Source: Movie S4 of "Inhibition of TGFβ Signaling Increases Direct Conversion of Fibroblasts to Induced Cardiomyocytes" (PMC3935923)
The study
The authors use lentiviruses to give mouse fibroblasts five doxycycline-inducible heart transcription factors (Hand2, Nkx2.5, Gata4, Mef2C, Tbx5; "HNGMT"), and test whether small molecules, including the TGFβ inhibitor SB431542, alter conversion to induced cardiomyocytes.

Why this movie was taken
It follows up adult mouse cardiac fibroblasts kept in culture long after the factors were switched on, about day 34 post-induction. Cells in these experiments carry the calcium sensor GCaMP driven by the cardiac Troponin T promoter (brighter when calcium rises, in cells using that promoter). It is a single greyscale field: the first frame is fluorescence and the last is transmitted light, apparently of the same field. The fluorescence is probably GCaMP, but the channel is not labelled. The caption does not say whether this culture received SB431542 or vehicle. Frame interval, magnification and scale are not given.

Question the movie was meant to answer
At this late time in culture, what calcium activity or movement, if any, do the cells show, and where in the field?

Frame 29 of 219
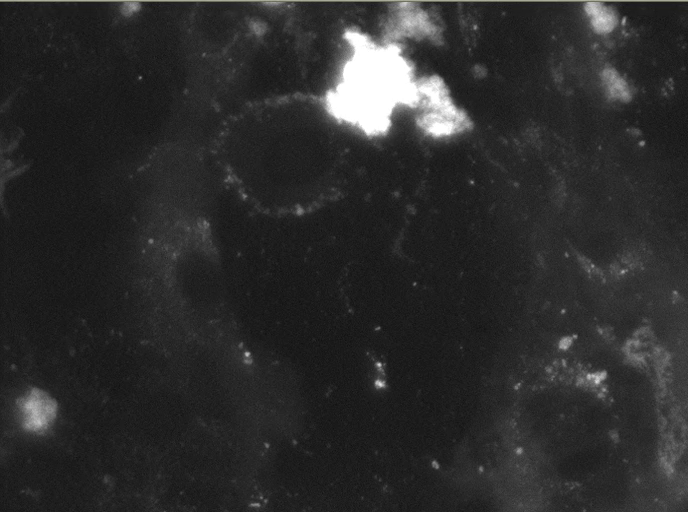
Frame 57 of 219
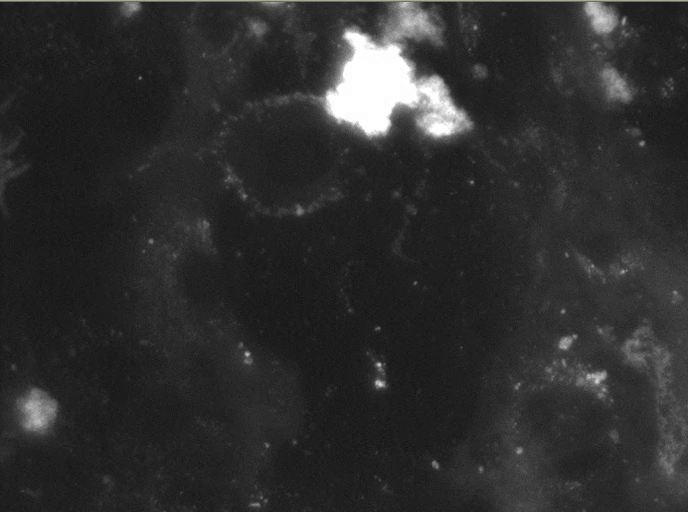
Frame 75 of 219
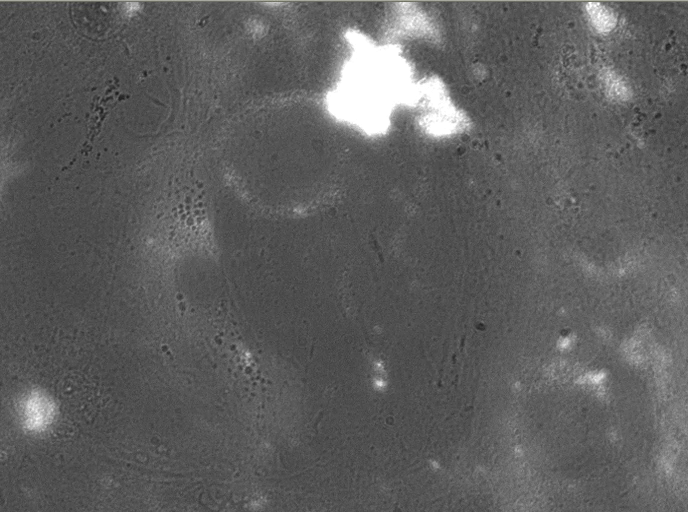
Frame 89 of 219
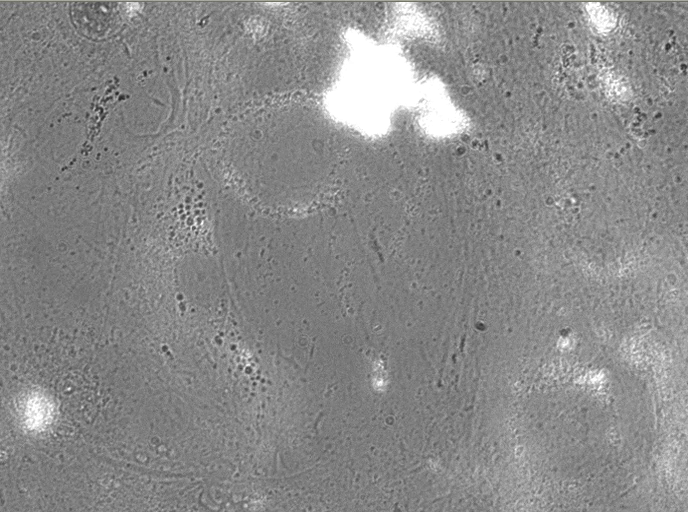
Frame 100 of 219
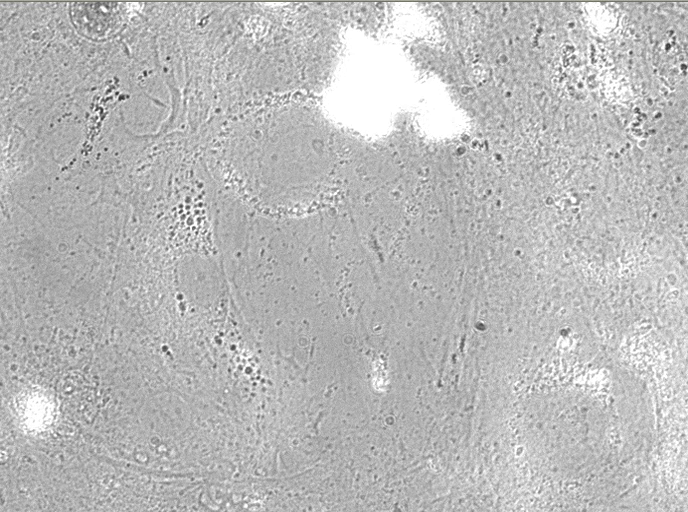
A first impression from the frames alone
One cytoplasmic zone skips beats that the rest of the cell fires. Seen in the frames: the arm and lobe brighten at every beat, about every 7 to 8 frames. The zone beside the nucleus flares strongly only at about frames 10, 27, 43, 73, 102 and 125, often one or two frames late. The ratio drifts from every second beat (10, 27, 43) to every third or fourth. Established knowledge: subcellular calcium alternans arises when ryanodine receptors recover slowly or stores refill incompletely. Inference: this converted cell may have two release compartments, an electrically triggered one and a perinuclear store with a longer recovery time. The background does not predict this. Frame spacing limits the timing, and store load, receptor recovery and photodamage cannot be separated here.

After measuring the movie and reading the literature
Calcium release near nucleus skips some beats
In one apparent heart-like cell made from mouse fibroblasts, the two ends show a small calcium rise on nearly every beat, while the region beside the nucleus made a large release on only 6 of 17 fully recorded beats.

The tests that would settle the mechanism (membrane label, voltage, caffeine, channel block, pacing) cannot be run on this movie, and the other movies do not repeat the finding. What follows concerns one apparent cell.

The first reader's observation is in the pixels. After repeated capture frames are removed, the left cell can be followed beat by beat. Its upper arm and lower lobe show a small calcium rise every seven to ten frames. The cytoplasm above the nucleus gives a large rise, 15-23 grey levels, on 6 of 17 fully recorded beats (9, 25, 42, 72, 102, 123), and little otherwise. These rises fall close to beats (p=0.0008), so they follow the rhythm but answer only every second to fourth beat.

The description needs correcting. The zone is not silent on skipped beats: 1-2 grey levels remain. It is often barely late: the delay is clear on one beat and nearly absent on three. And it is not one zone. The lower arm joins, and on one complete beat (58) fires without it; the patch south of the nucleus is missing in two of six zone releases. Beat 138 looks like 58 but has a single frame.

The later transmitted-light frames show the lower arm moving 0.5-0.7 pixel in 3 of 10 windows and 0.1 or less in the rest. That is an intermittent strong twitch free of fluorescence artefact, but it was not recorded together with calcium, and the south patch does not follow it simply. The next beat comes about one frame later after a large release (p=0.007, post hoc).

I favour local release failure inside one cell (about 60%). Store, receptor and cause are inferred. The first reader's slow recovery is not supported: large releases were not preceded by longer rests, and the zone failed after a rest longer than ones that had sufficed. The main rival, coupled abutting cells (about 30%), gains from the fact that two components explain most of the signal, and loses from the changing borders and both signals in the nuclear oval. Lamp light may explain the later, sparser pattern, not the early one.

The source paper reports only that beating lasted to at least day 34; the figures opened (1, 4, S5) show counts and staining. Subcellularly uneven alternans is known in atrial myocytes and single-cell alternans in iPS-derived cardiomyocytes. What is left as new is the setting: a directly reprogrammed fibroblast, n=1.

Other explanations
1. Two or more abutting or overlapping, electrically coupled cells, the central one following at a lower rate (about 30%). For: two NMF components already leave only 7.7% of the signal unexplained, thin side strips and another nucleus-like oval at lower left, and an apparent 2:1 neighbour in S3. Against: arm and zone separate at 58, south drops out in 2 of 6, both signals in the nuclear oval. Not excluded.
2. One cell whose action potentials alternate, so calcium entry varies (about 7%). Against: lobe and upper-arm rises do not track zone rises in the first 8 beats (correlations -0.02 and 0.04). The longer interval after large releases does not give the order of cause.
3. Motion or focus artefact (about 2%). Zone texture shifts 0.1-0.5 px on firing and skipped beats alike, while zone brightness nearly doubles only on firing beats.
4. Capture, saturation or display artefact (about 1%). Three of six zone releases lie in unclipped frames before the lamp ramp.
5. Lamp or photodamage: cannot explain the 2:1 spacing in frames 9-43, before the ramp; may explain the later 4:1 and 3:1.

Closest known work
Nearest opened: PMC9855423, rabbit atrial myocytes: alternans is subcellularly inhomogeneous, with regions that can alternate out of phase; release relays from periphery to centre. Same: regional failure of release while beats continue. Differs: native paced atrial cells (1.6-2.5 Hz), alternating beats, confocal, many cells.
PMC10209431 (opened): atrial cells and pairs; calls subcellular out-of-phase alternans rare, and shows discordant alternans in coupled pairs, which supports the two-cell rival. Cites Kockskamper & Blatter 2002 (PMC2290652, not available).
PMC11666346 (opened): human iPS-derived cardiomyocytes; alternans within individual cells after isoproterenol; no subcellular patches in the passages read.
PMC7434870 (opened): strong perinuclear IP3 receptor in iPS cardiomyocytes; a lead only. Cites Korhonen 2010 on local releases in developing cardiomyocytes (PMC2876799, not available), possibly close and unread.
PMC13448802 (opened): calreticulin barrier to reprogramming; synchronised oscillations, no regional failure in the passages read.
PMC3563653 (abstract opening only): model of receptor refractoriness and alternans.
Left as new: only the setting (a spontaneously beating, directly reprogrammed fibroblast) and the 2 to 4 beat spacing seen in one cell. Ten searches of the open collection found no such report; this is not proof of absence.

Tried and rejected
Rejected: duplicate frames, saturation (early frames) and motion as the cause; complete silence of the zone on skipped beats (residual 0.9-1.8); a single fixed zone.
Inconclusive: NMF residuals 0.191, 0.077, 0.057, 0.046, 0.039 for 1-5 components, with no clear number of patches; decay constants, unstable fits; upper-arm decay correction, fit failed; missing-beat blocks in S1/S3, which mixed cells.
Against: longer rest did not precede large releases; lag nearly absent in 3 of 6 releases; south movement largest near 187 without a large arm twitch.

